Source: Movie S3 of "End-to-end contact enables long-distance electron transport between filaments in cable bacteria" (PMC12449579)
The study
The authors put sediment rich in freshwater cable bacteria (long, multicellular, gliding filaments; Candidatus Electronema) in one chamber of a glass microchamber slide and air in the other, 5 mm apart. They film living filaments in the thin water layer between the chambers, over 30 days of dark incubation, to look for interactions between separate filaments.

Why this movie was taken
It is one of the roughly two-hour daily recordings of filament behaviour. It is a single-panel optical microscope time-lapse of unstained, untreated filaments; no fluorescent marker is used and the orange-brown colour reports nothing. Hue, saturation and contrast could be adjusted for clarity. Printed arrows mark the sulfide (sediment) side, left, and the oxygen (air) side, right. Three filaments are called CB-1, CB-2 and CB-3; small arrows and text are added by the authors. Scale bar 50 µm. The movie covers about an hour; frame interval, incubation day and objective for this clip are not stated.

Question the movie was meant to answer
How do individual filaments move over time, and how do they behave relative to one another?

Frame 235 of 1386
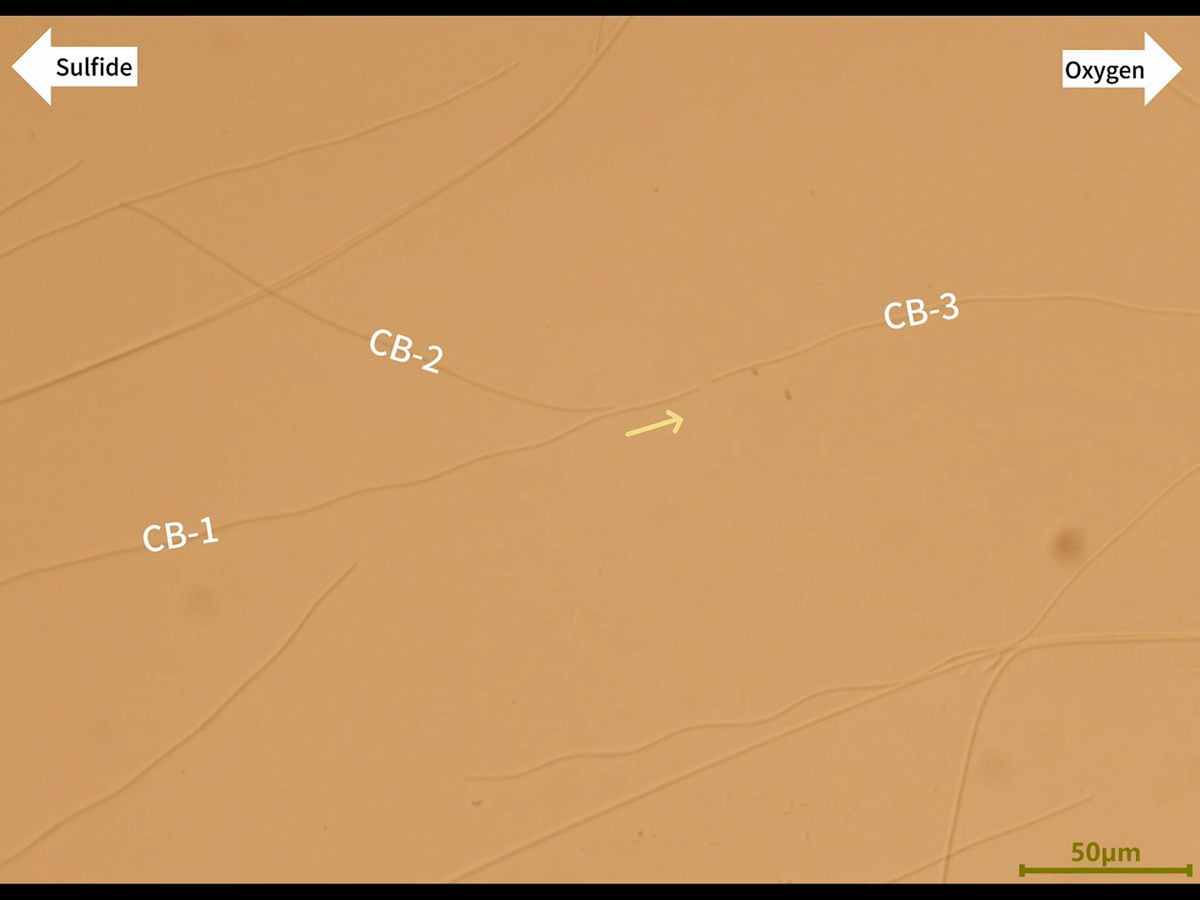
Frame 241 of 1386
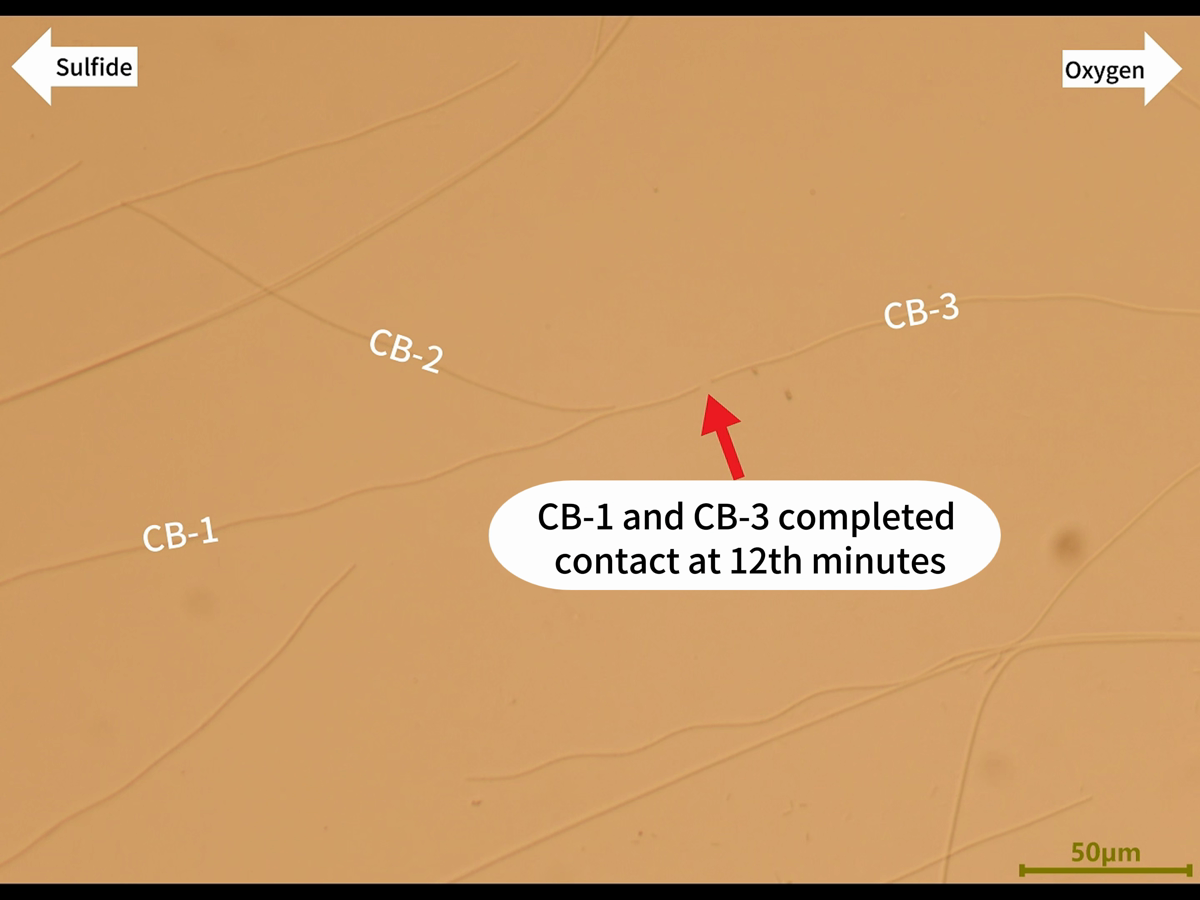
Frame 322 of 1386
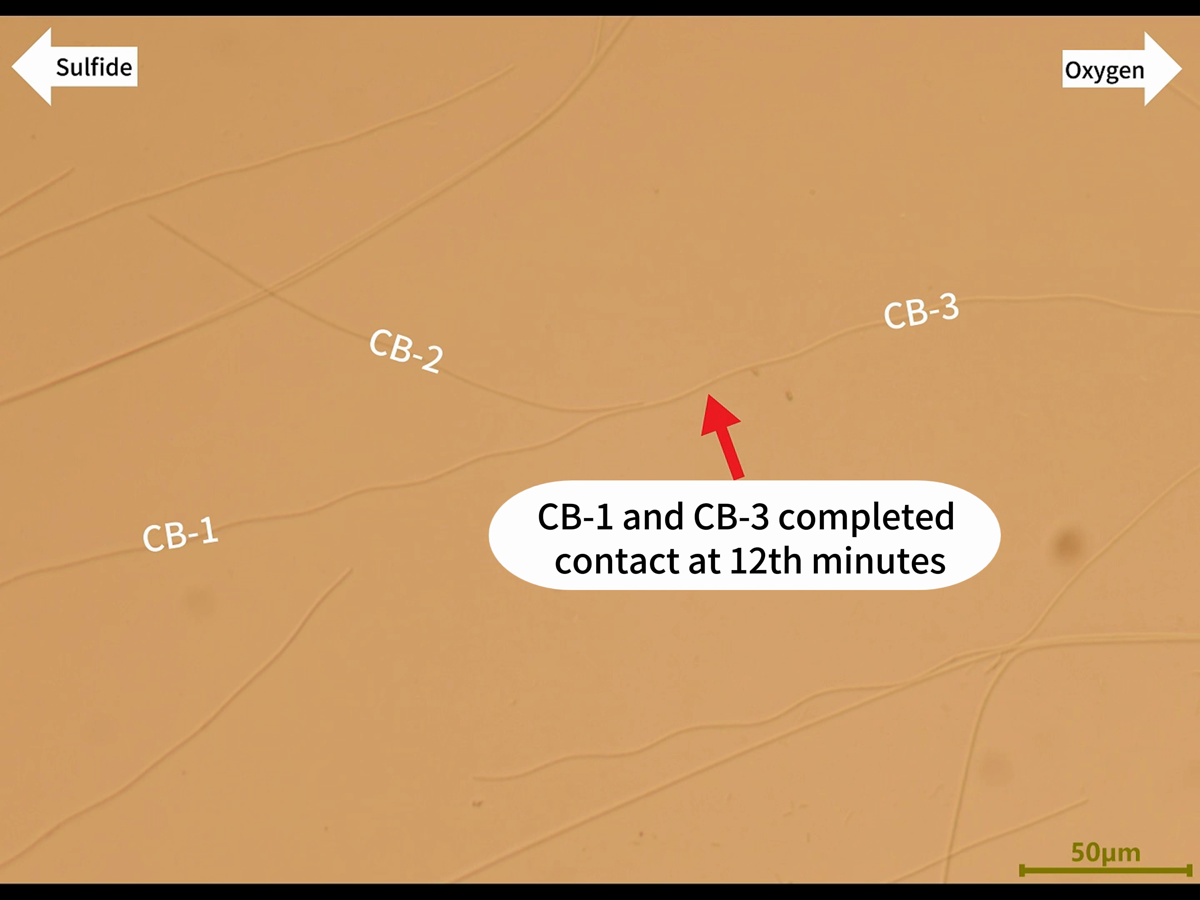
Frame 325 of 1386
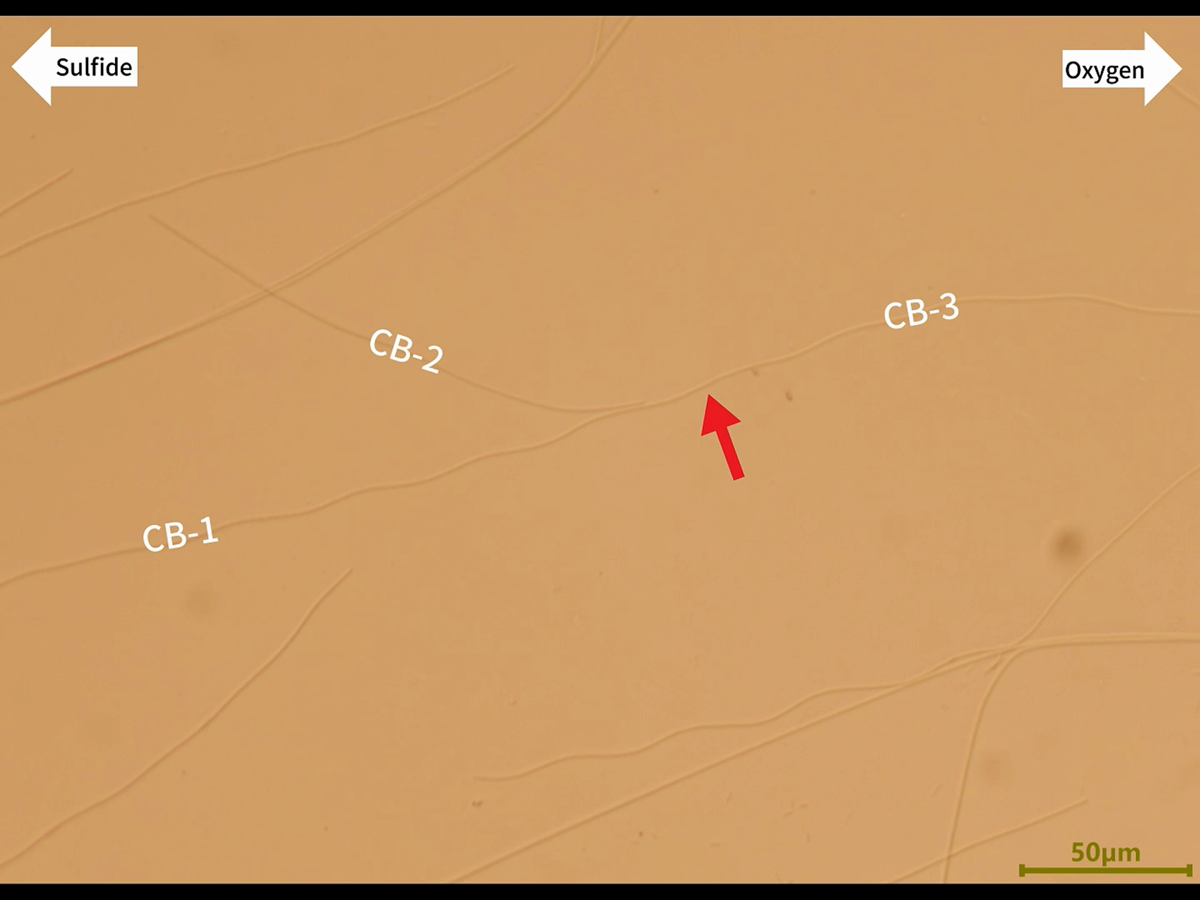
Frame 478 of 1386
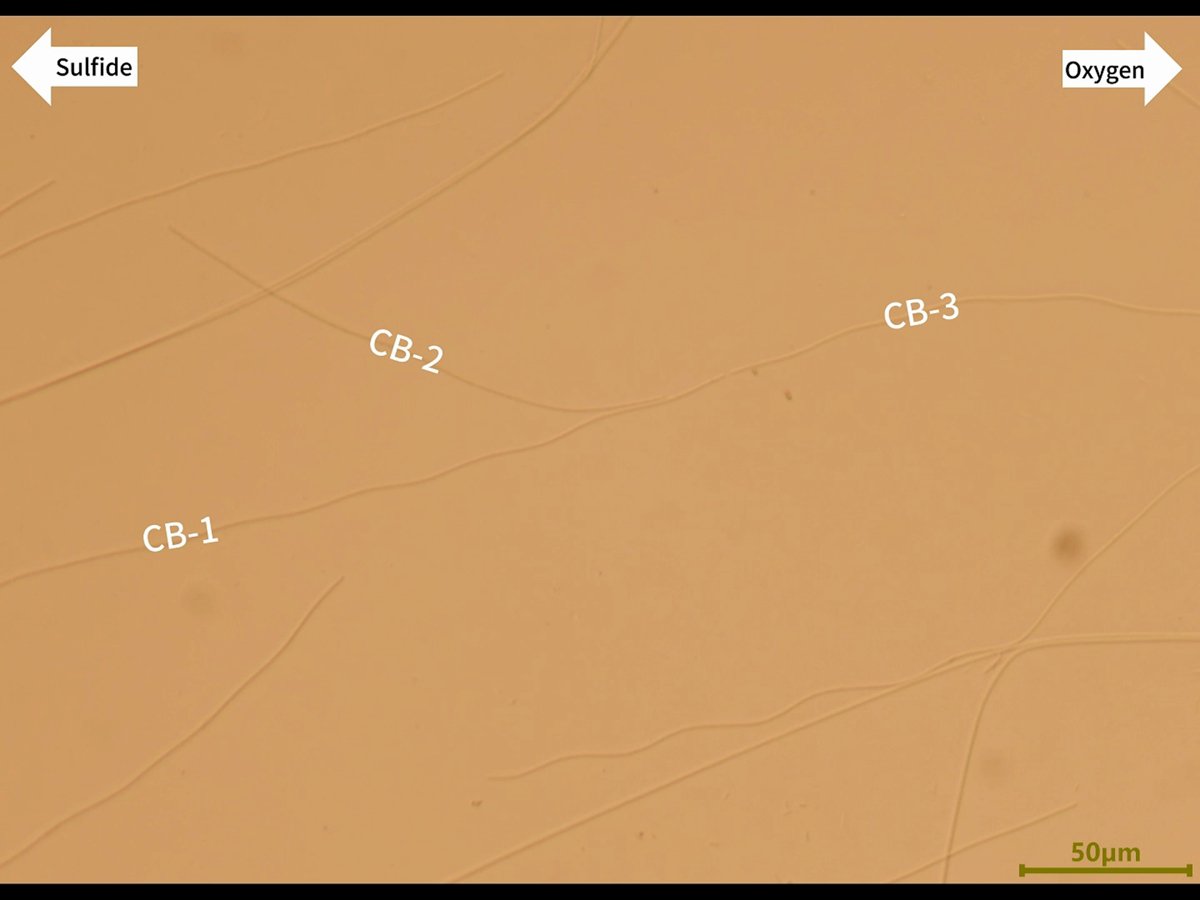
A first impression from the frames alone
One filament end (CB-3) makes serial, reversible end-to-end contacts with two partners at nearly the same place. Seen: the water between CB-1 and CB-3 closes by about frame 270, the line stays continuous for about 200 frames, then a break opens at about frame 470. CB-2 overtakes CB-1, and by the last frames CB-2 and CB-3 form a continuous line within a few micrometres of the first junction. Known from other work: filaments carry electrons along their length, so a junction that conducted would extend a short filament's reach. CB-2 (about 160 µm) cannot span the 5 mm between chambers. Inference: end contacts could act as temporary, exchangeable links. The movie shows neither current nor envelope contact, and a shared track would also bring the ends together.

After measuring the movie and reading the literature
Bacterial filament tip meets two partners in turn
One gliding cable bacterium meets the end of one neighbour, parts from it, and later meets the end of a second close by; the source paper already reports this sequence, and in this movie the meetings are no more frequent than shuttling on a shared path would give.

What could not be tested comes first. The movie carries no current, redox or envelope signal, so whether the meeting ends conduct is untested here. The one test I could run, meetings against chance, showed no excess.

Cable bacteria are long gliding filaments that carry electrons along their length. The first reader saw CB-3 meet CB-1, part, and later meet CB-2 nearby. Both labelled contacts close at optical resolution; one of the two is seen to reopen. The CB-1/CB-3 gap falls from 13.8 to 3.2 µm by frame 241, is unresolved from about 265, and returns at about 466. CB-2 then slides past CB-1, comes within 4.4 µm of CB-3 at frame 691 and retreats without touching. It closes on CB-3 only at about 1363-1372, after the authors' label, and the clip ends. The sites lie roughly 4-11 µm apart.

Movies S2 (one contact, one separation) and S4 (two labelled contacts) repeat the behaviour. Partner exchange is one event in one movie.

The simplest account, inferred, is shuttling on a shared path. Lateral wander is under 0.3 µm, and CB-1 turns about eight times without touching CB-3. Sliding one tip record in time against the other gives a mean of 2.97 meetings; two were observed. That null is weak: one selected clip, tips allowed to cross, uneven playback. It does not exclude docking. Cyanobacteria confined to tracks shuttle and reverse similarly. The authors' relay model rests on SEM and on a Raman drop in 10 sulfide-side filaments; the 10 oxygen-side partners did not change. Junction contrast stays below that of the filament, so a submicrometre gap is possible.

The finding is the paper's own: Results 3.4 and Fig. 4B describe this sequence and its flexible partners, and the authors already propose slime trails as guides.

Left over: the closed junction shifts in two of two complete contacts measured, which hints at adhesion or pushing but shows neither. CB-1 and CB-2 slide side by side, although contacts are said to be always end-to-end. The bystander and CB-3 run three to four times faster in frames 600-1020, and near-duplicate frames vanish in two of three background patches, the third disagreeing in part. I infer an undeclared playback change, which would put the later caption times in doubt; a common real acceleration is not excluded. The first contact lies outside that segment.

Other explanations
1. Docking that relays electrons (authors' view; about 35%, can coexist with the track account). For: SEM of one abutting pair (Fig. 4D); sulfide-side Raman 750 cm-1 falls after contact, P = 0.0008, n = 10 (Fig. 5). Against: the oxygen side does not change, P = 0.8352, n = 10; I found no control of filaments that moved alike without contact; no excess of meetings here. Unlinked Type 2 and Type 3 filaments do differ in redox state (Fig. 3), so a gradient for transfer exists. Untested in this movie.

2. A submicrometre gap remains (about 25%). For: S3 junction contrast stays below that of the filament (-3.0 to -3.8 against about -5), and the S2 notch never quite vanishes (9.18 against 10.80 at best). Against: tapered touching tips would look the same. Not resolvable here.

3. Tips at different depths (about 10%). For: water layer about 90 µm. Against: both tips are in similar focus with no doubled line at the CB-1/CB-3 junction, whereas overlap is visible where CB-1 and CB-2 cross. No z-stack.

4. Breakage and rejoining of one filament (under 5%): ends are already free at frame 1, though earlier history is unseen.

5. Editing artefact (under 3%): closing and opening are gradual; contact 1 lies outside the faster segment.

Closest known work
PMC12449579 (opened, source paper): the nearest; same filaments, same events, same relay interpretation, plus SEM and Raman. Nothing is left as new in the stated finding; what is left is a chance comparison and the closed junction's shift.
PMC12286601 (opened, keyword passages): gliding cyanobacteria, mostly confined to tracks, possibly slime, under agar and reversing at track ends. Same: track-bound shuttling. Differs: other organism; the passages read do not describe end-to-end contact or conduction.
PMC9998039 (opened, keyword passages): living Electronema filaments are highly motile; the passages returned describe no filament end contacts.
PMC10036481 and PMC11361709 (not opened, abstracts seen in search): flocking around cable bacteria with laser cuts and Raman; conductivity of freshwater filaments. Neither abstract shows filament-filament contacts.

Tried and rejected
An extra CB-2/CB-3 contact near frame 685: rejected, minimum gap 4.4 µm. A frozen last frame faking contact: rejected, closure is progressive. Stage drift as cause: rejected. More meetings than chance: looked for and not found, 2 observed against a mean of 2.97. Tracker failures set aside: 'reversals' at frames 262-361, and the 1.2 µm gap at 1201 and 271 readings caused by a label, flicker or closure. Frame-to-minute conversion: dropped, since CB-3, CB-2, CB-1 and the bystander change speed near 601 or 1021 while the captions imply no such change.

